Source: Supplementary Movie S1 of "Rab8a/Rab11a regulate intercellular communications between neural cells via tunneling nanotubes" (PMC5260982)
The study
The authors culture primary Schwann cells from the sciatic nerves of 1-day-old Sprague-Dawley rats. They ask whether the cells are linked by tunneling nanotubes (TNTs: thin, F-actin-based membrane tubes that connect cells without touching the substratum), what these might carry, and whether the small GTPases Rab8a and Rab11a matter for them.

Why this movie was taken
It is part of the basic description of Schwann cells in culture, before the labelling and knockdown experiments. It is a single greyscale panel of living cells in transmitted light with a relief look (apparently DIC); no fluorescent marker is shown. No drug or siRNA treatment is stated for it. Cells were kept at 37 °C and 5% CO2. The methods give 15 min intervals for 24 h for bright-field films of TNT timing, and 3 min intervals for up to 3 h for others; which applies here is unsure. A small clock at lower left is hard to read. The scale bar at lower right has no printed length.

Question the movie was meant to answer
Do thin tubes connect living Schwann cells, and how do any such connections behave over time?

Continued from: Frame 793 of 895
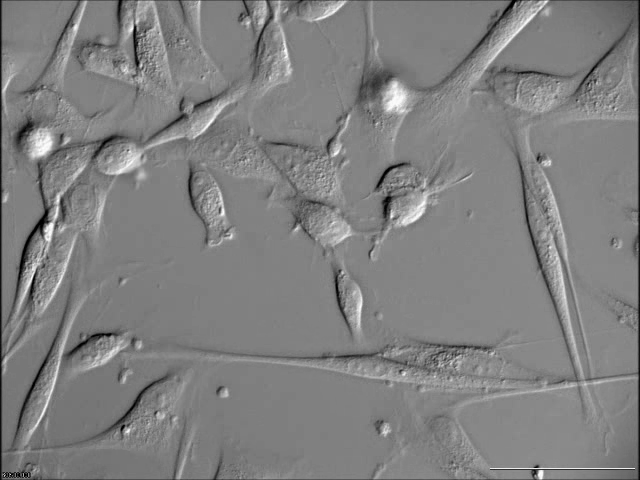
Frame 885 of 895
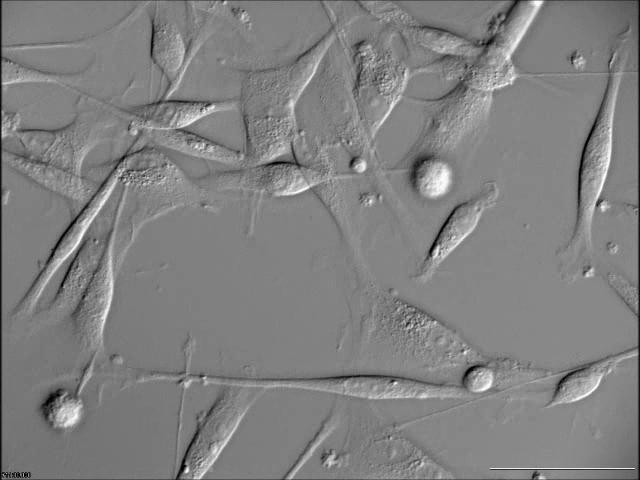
The Schwann cells still form thin links mainly by moving apart. On the right, the long vertical spindle withdraws late, as a cell beside it shifts to the broad upper process and draws its trailing connection into a long, straight strand. The strand seems to pass the tip of a newly elongated spindle, so its far anchor is uncertain and it could be a retraction fibre.

The small central cell briefly links the upper cells to the chain below, then contracts onto that chain. A process from above still reaches the chain's flat cell and becomes a long, fine, curved connection as the bodies separate. The small left-group cell I expected to rejoin the chain leaves instead; a left spindle extends its tail toward the chain's tip.

One of the former pair rounds up again and stays spherical, with a faint strand now running to a central cell, while the other crawls free and elongates. A rounded left-group cell also respreads. I see no division, so rounding again mostly looks like reversible loss of adhesion.

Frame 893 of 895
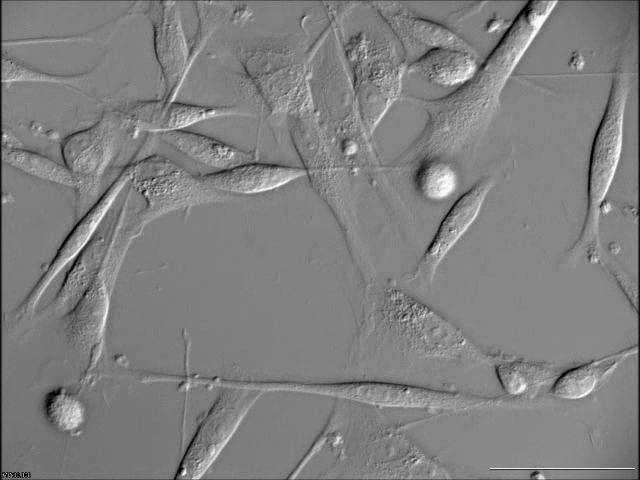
The Schwann cells end the film still stretching some strands and releasing others from their cells. On the right, the cell draped across the broad upper process pulls back early and rounds into an oval, yet the straight strand that seemed to come from it stays in place. It now meets the broad process's edge, so it either belonged to that process or was left behind as a retraction fibre.

The cell linked to the sphere draws toward the left group and elongates. Its thread lengthens across an intervening cell and still reaches near the sphere, as dislodgement predicts, though its far anchor could be the broad process. Below the chain, a thin, straight strand from a flat cell's corner still runs up to the chain's right end, where respreading cells cover it, so its far anchor is hidden rather than lost.

The small round cell slides along the chain and respreads toward its neighbour, undivided, while the upper sphere stays round. Thin links therefore do form here, but are continually remade; DIC cannot show whether any carries cytoplasm.

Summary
Schwann cells without axons form a shifting network of spindles and flat cells, moving by extending processes, pulling on contacts and dragging their bodies after them. The film's clock advances about 3 min per new image, so the 895 frames cover about 12 h. A long, straight strand links separate cells at frame 1, sweeps sideways as they migrate, and breaks after about 1.5 h (frame 111). By 201 (2.7 h), and repeatedly afterwards (notably 515–549 and 613–635), parting cells draw contacts into fine strands, most of which are soon lost. The left group and right cluster join through broad processes by 399 (5.4 h). This chain exchanges members, then comes apart by 751 (10 h). A strand grows from a rounded cell at 575–593, probably reaches the chain by 613 and is lost by 721, about 1.5 h later. Another thins, beads and recoils between 677 and 721. At 893, strands and broad chains coexist. Many cells round up and respread, with no clear division. Tension and adhesion probably set link lifetime.

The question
The movie answers partly. Thin strands do appear to connect living Schwann cells. The best cases are the sweeping strand (1–109), which was probably suspended, the thread drawn from a broad contact (515–549) and the outgrown strand (579–717). They arise mostly as cells separate, occasionally by outgrowth; both routes are known for TNTs in other cells (PMC13237313). They stretch, pivot and are usually lost, sometimes with a recoiling knob, while broad contacts often last longer.

Whether they are TNTs remains open. Retraction fibres and trailing processes look alike in DIC, and some strands proved to have a free end (227) or an uncertain anchor (885–893). F-actin, height above the substratum, membrane continuity and transfer cannot be seen.

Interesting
First, cells round up and later respread without visible division. One right-cluster sphere stayed round for about 2.6 h (589–783) before flattening. This could be reversible loss of adhesion or raised contractility. The one division-like event, a rounded mass parting into two bodies (115–121), followed the sudden collapse of two overlapping spindles, so it was more probably two cells separating. I am fairly confident of the reversibility, but not the cause. Chromatin and paxillin reporters, with ROCK inhibition, would test it.

Second, the outgrown strand came before its cell's elongation along the same path (593–613), though the cell later shortened and moved away. It may be a pioneer filopodium that guides a process, but it also followed the line of a process withdrawn shortly before, so a leftover fibre is possible. Confidence is low to moderate, from one case. Dual actin and microtubule imaging, with formin or Arp2/3 inhibition, would test it.

Third, strands bead around failure: the sweeping strand just before it broke (99–109), a smooth process as it snapped (137–141), and another well before release and recoil (677–721). A swelling also shifted along a strand (699–721). Tension or membrane composition can bead membrane nanotubes (PMC7018976); cytoskeletal loss is my guess, and the swelling may be cargo, a membrane pearl or strand sliding. The shape changes are moderately certain, their causes not. Membrane, F-actin and organelle labels, plus laser cutting, could separate these.

